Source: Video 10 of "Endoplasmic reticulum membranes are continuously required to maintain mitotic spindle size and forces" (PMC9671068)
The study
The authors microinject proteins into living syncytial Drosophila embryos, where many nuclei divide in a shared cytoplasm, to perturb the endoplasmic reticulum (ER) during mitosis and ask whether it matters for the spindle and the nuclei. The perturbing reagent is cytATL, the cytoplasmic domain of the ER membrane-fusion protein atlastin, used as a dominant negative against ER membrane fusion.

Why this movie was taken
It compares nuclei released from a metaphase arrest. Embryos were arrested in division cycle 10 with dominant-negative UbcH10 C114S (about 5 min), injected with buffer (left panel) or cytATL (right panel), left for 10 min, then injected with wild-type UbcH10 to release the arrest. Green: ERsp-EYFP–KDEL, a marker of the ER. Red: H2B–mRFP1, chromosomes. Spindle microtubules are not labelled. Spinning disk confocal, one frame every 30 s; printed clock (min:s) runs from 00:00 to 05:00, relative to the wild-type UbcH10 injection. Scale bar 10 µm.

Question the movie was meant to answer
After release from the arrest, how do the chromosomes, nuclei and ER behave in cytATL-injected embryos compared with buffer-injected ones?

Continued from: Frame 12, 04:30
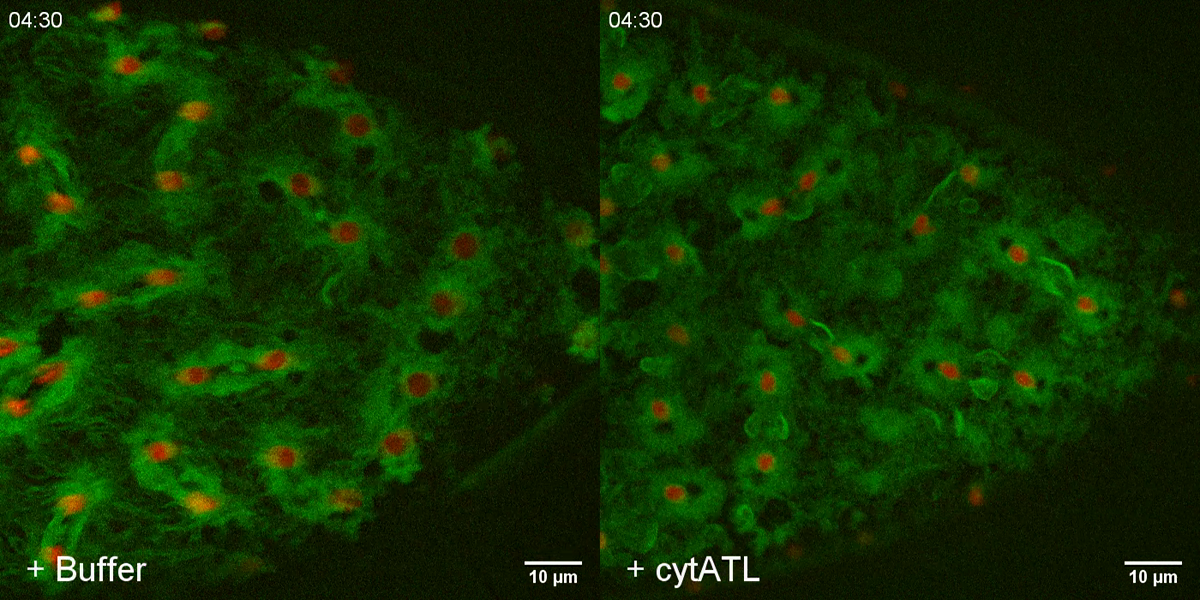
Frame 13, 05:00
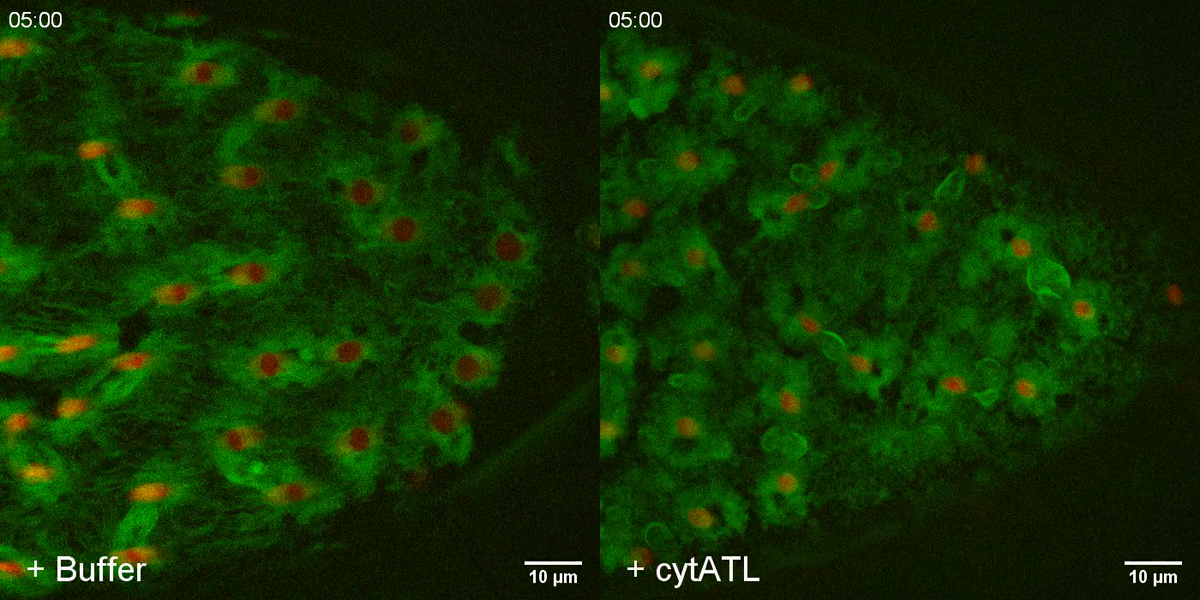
The buffer embryo spreads nuclear re-formation further inward: daughters that were finishing anaphase a frame ago now show dim, smooth H2B discs framed by ER, consistent with decondensing chromatin inside new envelopes, and ER patches remain between some sisters. Cytoplasmic flow has accelerated, carrying deep nuclei about 13–16 µm toward the edge but edge nuclei only 8–9 µm; the smeared, elongated outlines of the deepest nuclei are probably motion blur, not anaphase shape.

The cytATL masses are still about 3 µm and compact. Two leading pairs hold near 13 and 15 µm, so they have finished separating without visibly enlarging; a longer delay remains possible. The ER-poor discs around many masses have filled in, so that ER marker now overlaps the chromatin and only a few keep a faint rim. Buffer nuclei near the edge keep ER-free interiors despite faster flow, so blur alone is a poor explanation, though a focus shift could contribute. These masses may never have gained sealed, growing envelopes. Flow is weaker here, up to about 6 µm, but different position or timing could explain that.

Several cytATL midzone rims, seen last frame as thin arcs, are now rounded, chromatin-free profiles, one about 7 µm wide. Membrane persists between sisters, perhaps sealed into sacs rather than recruited to chromatin. Some midzone ER is normal at telophase in these embryos (PMC4331435), so it is the large rounded shape that stands out.

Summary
In the syncytial embryo, APC/C activity triggers sister separation while ER encloses the semi-open spindle and then helps rebuild nuclei. From 00:00 to 01:30, both embryos stay in metaphase. With buffer, ER strands radiate from the poles and broad envelopes surround the spindles; with cytATL, the ER is already haze, polar clouds and thin rims, and plates are shorter (about 5.3 against 7.4 µm). Anaphase is clear by 02:30. It spreads inward from the edge with buffer, but is patchy with cytATL, where many deep plates open before those near the tip. By 04:00 many sisters in both embryos are 12–14 µm apart. Buffer ER sleeves still reach both chromosome masses, and early daughters begin to swell inside ER-poor discs. By 05:00 buffer daughters near the edge are dim discs about 5 µm wide, consistent with decondensation inside new envelopes. CytATL masses stay near 3 µm. Small ER-poor discs, some with thin ER rims, surround many of them at 04:30, but most have filled in by 05:00, while rounded ER profiles lie between sisters.

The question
The movie answers this partly. CytATL does not prevent anaphase: sisters separate from 02:30 and many travel about as far as buffer sisters by 04:00, although two central pairs lagged. The visible defect comes afterwards. Among pairs that had split by 03:00, buffer daughters reach nearly 5 µm by 04:30 and cytATL daughters only 3 µm, so a later anaphase does not explain it. ER does gather around cytATL chromatin, so the movie does not show that membrane fails to arrive; sealing or expansion may fail instead. This supports a role for atlastin-dependent ER fusion in timely nuclear re-formation. Permanent failure is not shown, because recording stops about two and a half minutes after the first separation. Envelope sealing and import were not measured, and one embryo per condition is shown.

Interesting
1. Rounded, chromatin-free ER profiles lie between cytATL sisters at 05:00. In several spindles they can be followed back to the rim that enclosed the metaphase spindle, so old envelope is probably left behind. I am fairly sure of that origin, less sure the profiles are closed; some midzone ER is also normal at telophase (PMC4331435). Z-stacks, electron microscopy and a lamin or nucleoporin marker would test this.

2. CytATL spindle regions look smaller, and plates shorter, before release. In the study's tubulin-labelled movie of arrested embryos, spindle area falls by about a third over nine minutes with cytATL and hardly changes with buffer, so smaller spindles are likely here too. Rab1 loss, which also disturbs the ER, gives mini-spindles in these embryos (PMC10690056). Confidence is fairly high for size and low for mechanism: the enclosure may concentrate spindle proteins, or polar ER may hinder centrosomes. Cutting the envelope with a laser without cytATL, while measuring spindle length and centrosome proteins, would help separate these.

3. Cytoplasmic flow late in the movie is stronger with buffer (up to about 16 µm against 6 µm in 30 s). Connected ER might help transmit forces, or exit timing and field position might differ. Two embryos dividing without cytATL in the same study also differ, about 8 and 4 µm in 30 s at their peak, so confidence in a cytATL effect is low. Tracking inert beads and cortical myosin in position-matched embryos would separate these.

